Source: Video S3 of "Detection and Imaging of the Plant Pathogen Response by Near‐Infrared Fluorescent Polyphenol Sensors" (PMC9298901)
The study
The authors build carbon nanotube sensors for plant polyphenols (defence chemicals) and test them in solution, in plant extracts and around living soybean (Glycine max) seedling roots.

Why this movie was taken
It tests a two-sensor, ratiometric version of root imaging. A seedling lies on agar containing PEG-phospholipid (6,5) nanotubes (900–1100 nm), which dim with polyphenols, and (AT)15-DNA (7,6) nanotubes (>1100 nm), used as a reference. The root was wounded and given an elicitor from the cell wall of the pathogen Phytophthora sojae. Colour shows the sensor/reference ratio, apparently relative to the first frame; a lower ratio would mean more polyphenol. No colour key is printed. In the related figure, root tissue is overlaid in black. Single panel, remote camera; the clock runs 00:00 to 09:00, taken as hours:minutes after induction, about one frame per hour. No scale bar.

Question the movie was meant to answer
Does the sensor ratio in the agar around the challenged root change over time, and if so, where and when?

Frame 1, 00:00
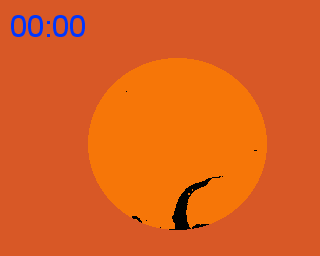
A soybean seedling root lies on agar that serves as an artificial rhizosphere. It enters at the edge of the round agar field, curves and tapers toward a thin end, probably the tip; the wound itself cannot be picked out.

Soybean roots are known to store isoflavone conjugates and to exude phenolics. Wounding can spill stored compounds at once. In other work, *P. sojae* wall glucans are sensed at the root cell surface and switch on phenylpropanoid and isoflavonoid genes, so that new phytoalexins such as glyceollins build up over hours. The elicitor mimics attack without a living pathogen.

Polyphenols that leave the root should diffuse into the agar and dim the PEG-phospholipid (6,5) nanotubes more than the (AT)15-DNA (7,6) reference, lowering the ratio. The sensors report chemistry outside the root, not synthesis within its cells, and do not identify a single compound.

At 00:00 the challenge has just been given, and the ratio is the same beside the root and far from it. If each point is normalised to this frame, that evenness is built in: it sets the baseline but does not show that the agar is free of polyphenols. A fall spreading outward from the root would support release; a uniform shift could instead reflect sensor or agar drift.

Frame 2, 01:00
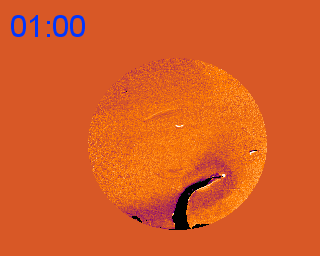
The challenged root appears to have begun changing the chemistry of its surroundings within the first hour. Taking darker shades as a lower sensor/reference ratio (there is no key), the fall is deepest in a patch beside the older root's outer flank, and smaller around the tip and in the agar just inside the bend. Agar in the middle of the plate barely changes, which favours a local source. But the far margin falls about half as much as the tip zone, and the plate edge facing the tip rises slightly above baseline, so there is real background variation too.

Around the tip the halo reaches about two widths of the older root, plausible for small phenolics diffusing for an hour, and this speed probably favours leakage of stored compounds, perhaps isoflavones, over glyceollins made anew. The outer-flank patch is harder to explain by diffusion: it is almost evenly low for about four root widths, which could instead mark applied elicitor liquid or wound sap. The arc beside the upper flank is also lowest about one and a half root widths away from the root, not at its surface.

The wound site remains unclear. The paired bright and dark rims on opposite sides of the root probably mark a slight root shift, not a polyphenol change.

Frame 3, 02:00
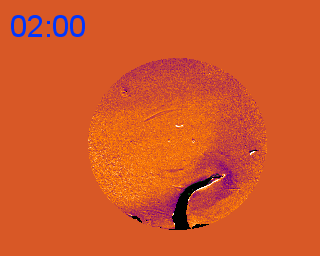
The root adds little detectable local change in the second hour; most of what happens is a shift of the agar itself. The sensor ratio falls together across the whole part of the plate that the tip faces, behind a front running far from the root, and again along the far margin. Phenolics from the root could not reach that area in an hour, so drying, uneven lighting or sensor drift is more likely.

The agar just ahead of the tip does drop, but by about the same amount as the agar beyond it, so the tip's contrast with its neighbourhood is unchanged and this fall is not evidence for further release. Inside the bend, the fall is likewise no larger than in distant agar. The broad patch beside the older root's outer flank, outside the shifted area, hardly changes; only the agar against the root there falls slightly, as weak continued leakage would do.

This weakens the argument against drift: release is supported by the local contrast set up in the first hour, not by the new darkening. The thin dark rim along the outer flank of the bend, opposite the bright inner rim, probably reflects further slight shifting of the root. The ratio gives no sign yet that elicitor-induced synthesis has added to stored phenolics.

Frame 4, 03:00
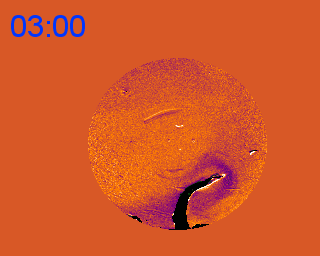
The root's surroundings keep changing while part of the distant agar moves back toward baseline. The sensor ratio falls a little further at the tip, beside the older root's outer flank and in the agar inside the bend, yet rises again across the tip-side agar and far margin, recovering roughly a fifth of their earlier fall. Drift shared by the tip-side agar would not split this way, so local release of polyphenols is better supported than at 02:00.

Around the tip, the fall has sharpened into a hooked band that curves back along the root. Along the upper flank near the tip, agar closer to the root still has a higher ratio than the band itself, an offset present since the first hour, so steady leakage from that whole surface is unlikely. Beside the older flank, by contrast, the fall is now clearly deepest at the root and fades outward, as continued leakage would give. The band lies where it did two hours ago, so an early pulse moving outward is doubtful; the edge of applied elicitor liquid, or chemistry near the root affecting both sensors, is possible.

Three hours is enough for defence genes to be induced in other soybean work, but newly made glyceollin is probably still a minor contributor.

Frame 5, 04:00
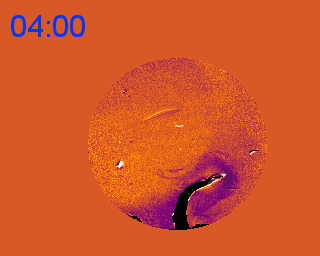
The root's surroundings change abruptly this hour, along both sides of the root. The sensor ratio drops most across the agar enclosed by the bend, and also just beyond the tip and beside the older root's outer flank. Most distant agar barely changes, so a source at or near the root remains the better explanation.

The fall inside the bend is not confined to a zone against the root: agar near the plate edge, which was still close to baseline an hour ago, drops almost as much. At about two to three root widths from the root, phenolics could have reached it by now, but a sudden and nearly equal drop all the way to the plate edge could also include drying or another edge effect. Near the tip, about two-thirds of the fall is shared with the agar beside it.

The hooked band deepens in place, which continues to argue against an outward-moving pulse. Continued release is one explanation. Slow sensor binding is a less likely one, because similar polymer-coated nanotubes respond to polyphenols within seconds in other work [PMC9313876]; lasting effects of applied elicitor liquid could look similar. The upper flank near the tip still has a higher ratio than the band, so output along the root is probably uneven. Elicitor-induced isoflavonoid synthesis could be starting, but the ratio cannot show that.

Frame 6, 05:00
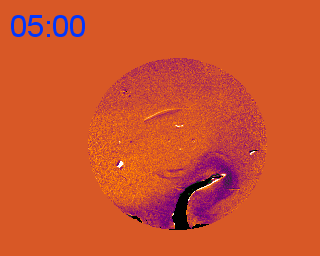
The root's chemical footprint pauses this hour, while the distant agar drifts. The sensor ratio falls slightly just beyond the tip and along the arc over its upper flank, but agar farther out on that side falls by the same amount or more, so this is not clear evidence of further release. The patch inside the bend stays about the same, and the ratio rises slightly against the older root's outer flank, beside the root inside the bend, and toward the plate edge there.

Slower release, loss by diffusion that balances or slightly exceeds supply, or sensors nearing saturation could each explain the pause. The arc still does not move outward, which again argues against a travelling pulse.

The largest change is far from the root: the ratio falls along the opposite margin and down the side of the plate the tip faces, less so in the agar between. Diffusing phenolics could not readily reach the far margin, so background drift has returned, and the quiet distant agar I relied on at 04:00 was only temporary. In elicited soybean seeds, measurable glyceollin I appears only after 8 h [PMC6152012], so if roots behave alike, new glyceollin probably contributes little yet; no second wave of release appears.

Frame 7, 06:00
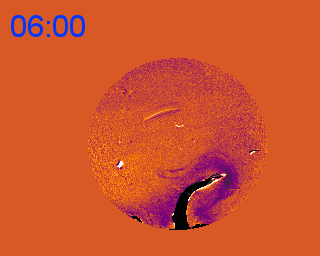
The root's chemical footprint holds without deepening. The sensor ratio just beyond the tip, along the band running into the bend, and beside the older root's outer flank stays within a small margin of its level an hour ago. The clearest local change is the other way: inside the bend, the ratio rises in the agar closest to the root, so the lowest agar there now stands off from the root surface more distinctly.

Continuous leakage from that inner surface should keep the adjacent agar lowest, so release there has probably slowed, or root chemistry is affecting both sensors; slight root movement may also blur the nearest strip. The persistent low band could mean supply balancing diffusion, or polyphenols held on the nanotubes, which bind them tightly in solution [PMC9313876]; the ratio cannot say which. The band at the tip hardly widens, though freely diffusing small phenolics should keep spreading, so retention or a fixed edge of elicitor liquid remains possible.

Distant agar is also nearly steady: the far margin regains only a small part of last hour's fall, and the plate edge facing the tip rises slightly. Most of that background drift is therefore lasting, and only the root-centred contrast bears on release. No separate induced phase stands out at six hours.

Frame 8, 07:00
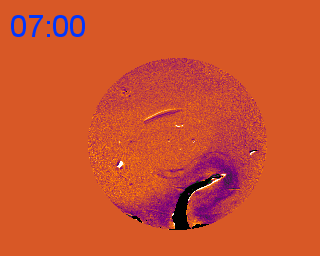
The root's chemical footprint is close to a plateau around the tip but spreads on its plate-edge sides. Inside the bend, the sensor ratio changes little in the middle of the low patch but falls on its outer side, toward the plate edge; it also falls along the plate edge beyond the older root's outer flank. The band around the tip stays about as low and as wide as at 06:00, and most distant agar barely shifts.

Outward spread inside the bend is what diffusing polyphenols would produce, although the nearby plate edge could trap them or add an edge effect of its own. Around the tip, supply that roughly balances diffusion, or polyphenols held on the nanotubes, would keep the band in place.

Inside the bend, as along the upper flank, agar next to the root still has a higher ratio than the band farther out. Steady leakage from the whole surface should give the lowest ratio at the root, so this weakens a simple release model there; the edge of applied elicitor liquid, or root chemistry affecting both sensors, remains possible. The older outer flank fits local release better. At seven hours, induced isoflavonoids could contribute, but no new phase of release stands out.

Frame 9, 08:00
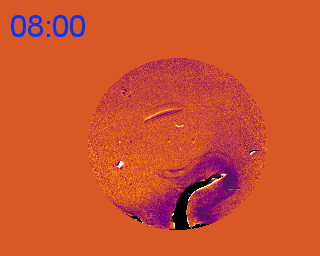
The root's chemical footprint is building again inside the bend, so any plateau is confined to other zones. The sensor ratio falls further in the patch inside the bend and along the strip joining it to the band around the tip, while the tip band itself and the older root's outer flank deepen only marginally. Distant agar holds its level or rises slightly, and the plate edge beside the bend hardly changes. This makes the hour some of the cleanest evidence for a local source, because neither plate-wide drift nor an edge effect accounts for it.

Because the ratio drops further where it was already among the lowest, sensor saturation, which I raised at 05:00, is less likely there. Polyphenol supply probably still outpaces loss, perhaps because compounds arriving from several root surfaces collect in this enclosed agar. The low zone also fills in toward the root, reversing some of the rise seen at 06:00, but a thin strip at the surface stays higher, so simple leakage from that whole surface remains doubtful. Eight hours allows a contribution from induced isoflavonoids, yet this small, gradual gain cannot distinguish them from stored phenolics.

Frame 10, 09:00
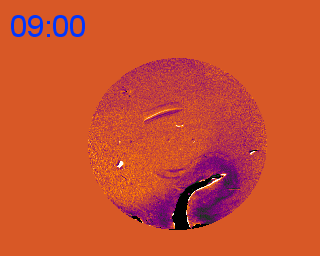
The root's surroundings are still changing at nine hours, with no sign of recovery. The sensor ratio drops sharply inside the bend, now the lowest agar on the plate, and in the strip linking it to the tip; the older outer flank also falls clearly. The lowest agar in the bend lies about two root widths from the root, not against it.

Most distant agar shifts far less, so the source is probably near the root. But the fall reaches the plate edge beyond the bend almost undiminished, as it did at 04:00, and those two hours together account for more than half of the bend's whole fall. Polyphenols diffusing outward from a late burst could do this, but steady release would build more smoothly, so an edge effect may contribute. Just beyond the tip, the fall is no larger than toward the nearby margin, so further release there is not shown.

Overall, the response begins within an hour beside the older flank, around the tip and just inside the bend, then builds unevenly, mostly in the bend. That supports prolonged local release, probably of stored phenolics with a possible later isoflavonoid contribution. Without a mock-treated root here, wounding, elicitor and ordinary exudation cannot be separated.

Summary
A wounded, elicitor-treated soybean root appears to change the chemistry of the surrounding agar over nine hours. Released polyphenols should dim the PEG-phospholipid (6,5) nanotubes more than the (AT)15-DNA (7,6) reference, lowering their ratio. The ratio is even at 00:00 because of normalisation. By 01:00 it has fallen most beside the older root's outer flank, and less around the tip and just inside the bend. The 02:00 darkening is mainly a shift of the whole tip-side agar. Around the tip, an arc present from 01:00 sharpens into a hooked band by 03:00. At 04:00 the agar enclosed by the bend drops abruptly out to the plate edge. Near-root change pauses around 05:00–06:00, then resumes mainly inside the bend, which holds the lowest ratio at 09:00.

Early leakage of stored phenolics would fit what is known of soybean defence. Isoflavonoids newly made in response to elicitor could add later, but in elicited seeds glyceollin I was measurable only after 8 h [PMC6152012]. The sensors report neither compound identity nor synthesis.

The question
Yes, the ratio changes over time, most strongly near the root: beside the older flank, around the tip and inside the bend from 01:00, with the largest later falls in the bend at 04:00 and 09:00. Tip contrast with nearby agar is nearly steady from 06:00. Distant agar also falls, in steps that mostly persist, ending roughly a quarter to two-fifths as low as the tip zone. Drift therefore adds to the local pattern but does not explain it; the cleanest local gain is at 08:00, when distant agar stays level.

The movie answers where and when in relative terms, but only partly as a test of polyphenol release. The direction of change is inferred without a key, and there is no mock-treated root. The paper's two companion recordings use other displays and do not state the treatment, so they cannot serve as controls here.

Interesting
1. *The zones differ in later timing, not in onset.* All three zones change within the first hour, but after 06:00 the bend deepens far more than the tip. More than half of the bend's fall comes in two separate hours. Root zones may differ in stores or induction, the enclosed agar may trap compounds, or the plate edge may contribute. The timing is clear, the cause uncertain. Straight roots kept away from the edge, diffusion modelling and zone-by-zone exudate mass spectrometry would help.

2. *The lowest ratio often lies away from the root.* Beside the upper flank it is about one and a half root widths away, and inside the bend about two. In one companion recording the change is instead strongest at the root. Surface enzymes might consume phenolics, or elicitor liquid might set the pattern. Root chemistry might also dim the reference: (AT)15-coated nanotubes have been used elsewhere to detect nitric oxide [PMC9313876]. I am fairly sure of the offset, though root movement blurs the nearest strip. Separate sensor channels, pH and nitric oxide imaging and dyed elicitor would test this.

3. *The tip band barely spreads.* The arc over the tip's upper flank keeps its position from 01:00 to 09:00, whereas the halo in that companion recording widens. Polyphenols bind similar sensors tightly in solution [PMC9313876] and may be retained, or the band may follow a fixed liquid edge. Confidence is low. Spotting a known polyphenol on root-free sensor agar, then removing or washing it, would measure spread and reversibility.

